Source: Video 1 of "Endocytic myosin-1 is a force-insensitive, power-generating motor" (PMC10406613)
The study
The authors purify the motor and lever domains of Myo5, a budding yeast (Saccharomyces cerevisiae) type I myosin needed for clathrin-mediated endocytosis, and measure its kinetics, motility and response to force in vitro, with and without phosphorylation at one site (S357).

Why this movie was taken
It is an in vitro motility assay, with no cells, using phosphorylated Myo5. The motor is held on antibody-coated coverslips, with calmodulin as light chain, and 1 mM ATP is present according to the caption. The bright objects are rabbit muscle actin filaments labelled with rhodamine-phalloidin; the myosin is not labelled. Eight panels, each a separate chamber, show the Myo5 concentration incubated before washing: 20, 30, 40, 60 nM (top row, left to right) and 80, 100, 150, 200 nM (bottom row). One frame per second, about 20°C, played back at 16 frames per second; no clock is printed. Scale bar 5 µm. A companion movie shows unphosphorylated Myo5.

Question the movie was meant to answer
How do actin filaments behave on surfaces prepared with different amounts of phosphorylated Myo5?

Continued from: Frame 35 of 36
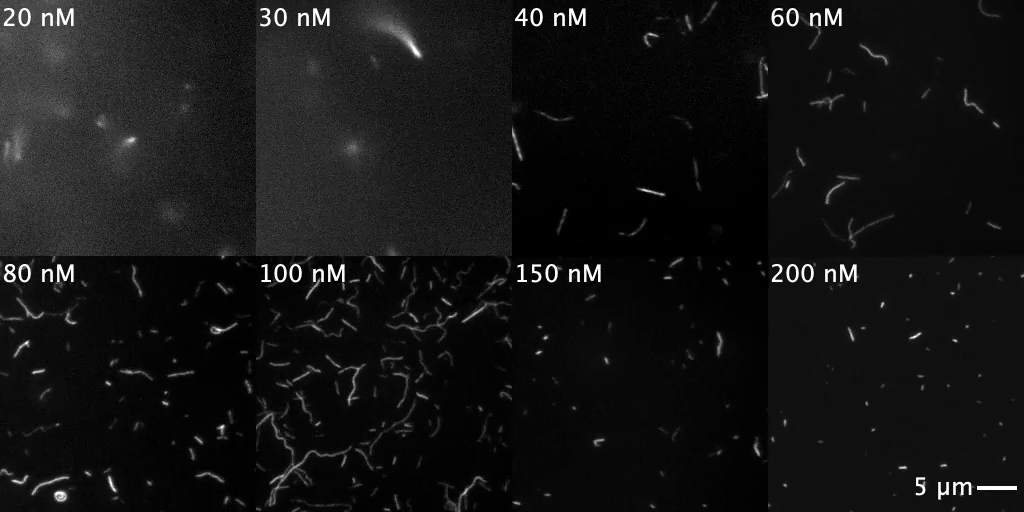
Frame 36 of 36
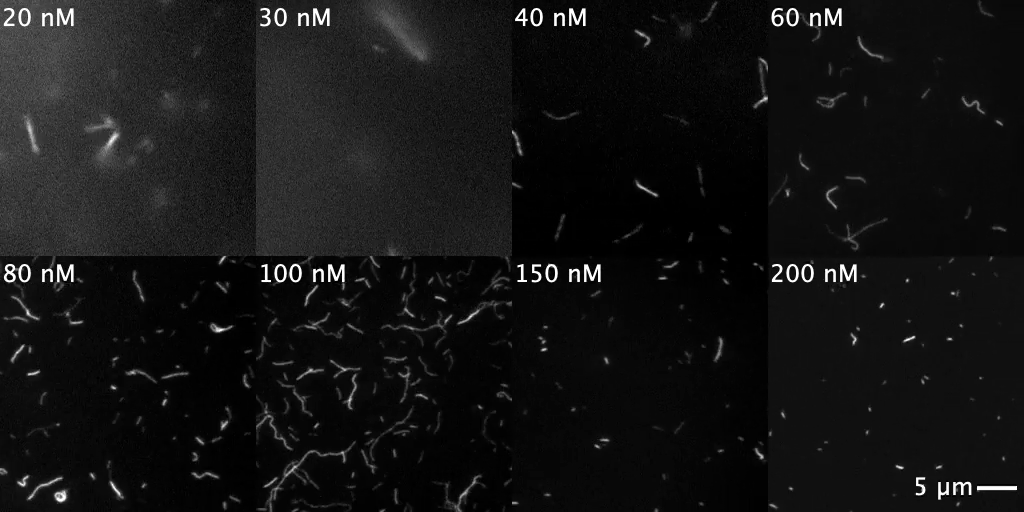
Phosphorylated Myo5 shows the same density dependence in the last second: sparse motors make passing contacts, while denser lawns keep actin at the surface and moving. At 20 nM, one hazy filament settles into a nearly flat rod and two others appear sharp along much of their length, forming a V. At 30 nM, the upper filament loses its sharp end and blurs overall while the central haze almost vanishes. Capture can thus still occur with few motors, but it is rarely held.

On denser lawns, motors keep compressing actin whose front lags. At 60 nM, a kinked filament folds into a tighter zigzag and another closes into a loop. At 200 nM, a rod that had been gliding straight for several seconds bends into a chevron, while the one that had just opened out stays straight and slides on. At 80 nM, a looped filament's free tail shortens by roughly 0.5 µm, probably being fed into the coil. The 80 nM ring and the 150 nM pinned piece outlast the recording.

Buckling is therefore visible across the gliding range, but this movie alone can't show what phosphorylation changes.

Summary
Phosphorylated Myo5 motors fixed to glass bind actin, swing their calmodulin-bound levers and release with ATP, so many brief strokes together slide each filament lengthwise. Motor density determined whether actin stayed. At 20 and 30 nM, from 0 to 35 s, filaments touched down, swung or blurred within seconds; some probably stayed near the surface and landed repeatedly, but none glided steadily. At 40 nM and above, most lay flat and glided, with median speeds of about 0.6 to 0.8 µm/s in every chamber.

Filaments bent either because a free front took a new course or because motors kept pushing behind a held front. A long 60 nM filament turned a corner by 9 s without slowing, seemed to open a gap there by 12 s, and by 15 s its pieces moved independently. One piece crumpled, closed into a ring at about 18 s and was nearly straight by 20 s. At 80 nM, an arched filament broke at a kink between 12 and 14 s. At 150 nM, a long filament apparently parted at about 2 s. Holds lasted from a second or two to the whole recording: a short 80 nM filament coiled round one spot until about 24 s, and another ring stayed closed from about 28 s to the end.

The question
The movie answers the question clearly. With 20 to 30 nM phosphorylated Myo5, filaments make unstable contacts without sustained gliding (frames 1, 10, 21, 29 and 36). From 40 nM upward, actin is held flat and glides, so the threshold lies between 30 and 40 nM under these conditions. Above it, median speeds of automatically tracked filaments were 0.78, 0.74, 0.66, 0.66, 0.61 and 0.77 µm/s at 40, 60, 80, 100, 150 and 200 nM, with no steady trend, so speed depends little on density once gliding is sustained. These values exclude tangled filaments and include a few pinned ones. In the companion movie, unphosphorylated Myo5 shows no motility at 100 and 150 nM according to its caption, and from 200 to 500 nM filaments creep at only about 0.05 to 0.1 µm/s. Phosphorylation thus probably both lowers the amount of motor needed and speeds gliding several-fold, provided the two preparations bind the glass equally well.

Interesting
1. Bending may sever actin. The 60 nM break and the 80 nM break are convincing, since at 80 nM the two pieces together carry nearly all of the original label; the 150 nM ones are less so, because filaments overlapped. Motor forces are known to fragment actin in gliding assays with muscle myosin (PMC7948409), but light damage to the labelled actin could contribute. Varying illumination, and comparing filament lengths with and without ATP, would separate these.

2. Some actin resists the lawn. One short 150 nM piece occupies the same spot in frames 10, 21, 29 and 36 while neighbours move, and the short 80 nM filament left a faint speck where it had been held. An inactive head or surface defect is likely, but neither is visible. Removing inactive motors by pelleting them with actin and ATP should reduce such pinning if dead heads cause it.

3. Filaments curl into rings, yet several reopen. A held end explains this best. A strong turning bias, as reported for Drosophila Myo1D (PMC10374968), is unlikely, because 131 tracked filaments turned on average by only about 1° per second, no more than the error; a weak one remains possible. Scoring more unobstructed filaments on sparse actin would test it.

